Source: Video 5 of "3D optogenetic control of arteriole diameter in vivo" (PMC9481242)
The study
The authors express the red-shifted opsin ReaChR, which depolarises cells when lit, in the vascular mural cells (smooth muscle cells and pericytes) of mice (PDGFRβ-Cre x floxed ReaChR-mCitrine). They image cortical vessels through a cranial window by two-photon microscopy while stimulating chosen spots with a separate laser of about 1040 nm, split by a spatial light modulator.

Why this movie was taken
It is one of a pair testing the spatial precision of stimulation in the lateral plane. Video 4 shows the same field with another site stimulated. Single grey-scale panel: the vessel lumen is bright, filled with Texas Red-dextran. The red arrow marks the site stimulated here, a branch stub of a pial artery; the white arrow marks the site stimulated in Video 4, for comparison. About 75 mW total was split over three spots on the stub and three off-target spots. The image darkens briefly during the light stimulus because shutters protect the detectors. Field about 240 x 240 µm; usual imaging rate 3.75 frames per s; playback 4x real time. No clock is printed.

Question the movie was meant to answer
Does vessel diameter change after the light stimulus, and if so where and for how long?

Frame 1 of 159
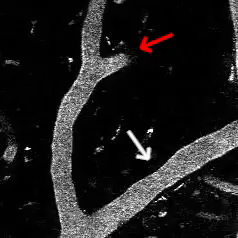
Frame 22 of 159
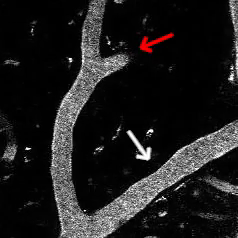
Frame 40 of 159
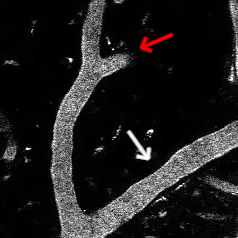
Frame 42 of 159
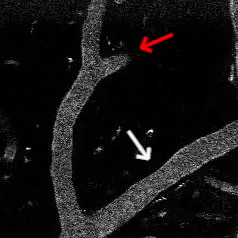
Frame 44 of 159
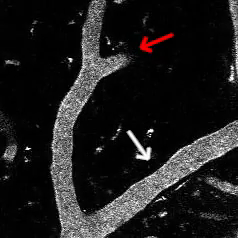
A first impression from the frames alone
The resting waist lies at the site stimulated in Video 4 and may be leftover contraction. The frames show a limb of about 24 to 26 µm with a waist of about 20 µm near the white arrow from the start, which later partly fills out. My earlier comparison put the same place at about 27 µm at the start of Video 4. If Video 4 was recorded first, the waist could be persistent tone from that stimulation, and its late widening could be release of that tone instead of a response to the present stimulus. This is inference because the recording order is not given. It matters because it would mean a light-evoked contraction can leave a memory of tone beyond the brief response seen at the stub.

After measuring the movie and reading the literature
Waist in a brain artery, cause not settled
In one mouse brain artery a narrow waist sits where light was aimed in a companion movie, but the whole artery was narrower in that recording and an untargeted stretch was narrowed more, so leftover contraction is possible but not shown, and unevenly raised resting tone is the likelier account.

The deciding test, recording order and interval, cannot be run: it is not in the material read. What follows is one vessel in two recordings.

The waist is real. Before its stimulus, Video 5 shows 20.2 px (about 20 µm) at the place lit in Video 4, with 25-27 px on either side, at every edge threshold tried. Video 4 starts at 27-28 px there without a clear waist. The later widening is also real: flat for about 10 s, then +11 % over the waist beginning 5-6 s after the stub was lit, and partly reversed by the end. The method sees known responses of about 20 %.

Against leftover contraction: 3 of 3 other stretches of the vessel are narrower in Video 5, and the left limb, which neither caption names as a target, is at 0.59-0.61 of its Video 4 width, below the 0.73 at the waist. The waist does not relax before its stimulus, then opens in a step. A second opsin vessel has no deficit at any of 14 positions about 45 s after a strong pulse, though its wall was damaged.

For leftover contraction: in Video 4 the slowest-recovering part lies at the waist's place and is still 2-3 % narrow at 14-16 s, while the adjoining stretch is 3-5 % wide. That is a small local after-effect, about a tenth of the deficit in Video 5, so memory would need summation over repetitions. The coincidence of place has a chance of about 0.21 on this limb.

Measurements that went against my own reading: spontaneous changes in the left limb reach only +4 or -5 %, so a +13 % rise at the waist is not routine there; and the one opsin-negative vessel recorded twice kept its resting profile within 5 %. These lower my confidence in ordinary tone changes from 75 to 60 %.

The tone account still explains the most, because it covers the whole vessel. A shifted focal plane may add to the difference, as landmarks move unevenly between the movies, but cannot by itself make the waist widen without drift. Fig. 4G, averaging five repetitions, shows no late dilation at this site, so the widening was not a regular response. Fig. 4H shows both sites dipping near 27 s with no stimulus, so slow spontaneous changes do occur in this vessel.

The cause, the mechanism and any generality beyond this vessel are untested. The nearest papers opened are the source, which normalises away resting width, and PMC4188025, which shows spontaneous vasomotion of similar size in ear arterioles.

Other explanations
(1) Leftover light-evoked contraction, Video 4 recorded first (about 18 %). FOR: the slowest-recovering part of Video 4 is at x 150-162, the waist place: -9 % at 5-7 s, -5 % at 9-11 s, still -1.9 to -3.3 % at 14-16 s, while x 177-192 is +3 to +4.7 %. Video 4's own pre-stimulus rise of about 3 % there could be the tail of an earlier repetition. AGAINST: what remains at 16 s is about 3 %, against a 27 % deficit in Video 5; the waist minimum (20.1 px) is below Video 4's narrowest three-frame width (21.0 px, only about 5 % apart), so one decayed pulse is not enough; the left limb is unexplained; no relaxation occurs before the Video 5 stimulus; Fig. 5 video 1 has no deficit at any of 14 positions shortly before its second pulse (0 to +33 %, some affected by damage). Summation over repetitions is untested.
(2) Focal plane or tilt alone (about 12 %). FOR: landmarks shift unevenly between movies, mostly 4-10 px, and off-vessel features differ. AGAINST: the waist widens without drift, so part of it is active.
(3) Fixed shape, laser injury or light effect without opsin (about 5 %). AGAINST: Video 4 has no waist there; control vessels at 200 mW change by at most about 1.5 % in 2 of 2 movies. At 265 mW the third narrows broadly by 5-15 %.
(4) Late widening as a remote response to stub light (about 5 %, bears only on the widening). FOR: it starts 5-6 s after light. AGAINST: Fig. 4G site-2 mean of five repetitions stays near zero; single-run behaviour cannot be recovered from it.

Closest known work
PMC9481242 (opened; source): same vessel and stimuli; focal constriction recovering in seconds to about 30 s, slower at high power. It does not treat resting shape. PMC4188025 (opened): mouse ear arterioles, spontaneous vasomotion of 5-6 µm in a 35 µm vessel and irregular constrictions, mostly awake, rarer under anaesthesia; size is similar, but organ differs and changes are nearly uniform along the vessel. PMC8339585 (abstract only): myogenic tone sets resting diameter at 50-80 % of maximum. PMC10771846 (opened; searched for recovery terms, no match) and PMC10953087 (opened; capillary modelling) do not report it. Left as new: only a waist at a previously or later stimulated site in one vessel, cause unknown.

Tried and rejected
My first version said the Video 4 site was back within about 1 % by 13 s; that was a wide average, and at x 150-162 it is still -1.9 to -3.3 %. It also put the tone account at 75 %; lowered after the left-limb fluctuation and control-vessel tests went against it. Dating the movies by dye brightness (119 against 144 grey levels): display scaling unknown, unusable. Site and video numbering: not evidence of order. Profile correlations (0.67, 0.59): smooth, one vessel, not used as a test. Edge threshold and in-plane drift: rejected as causes.

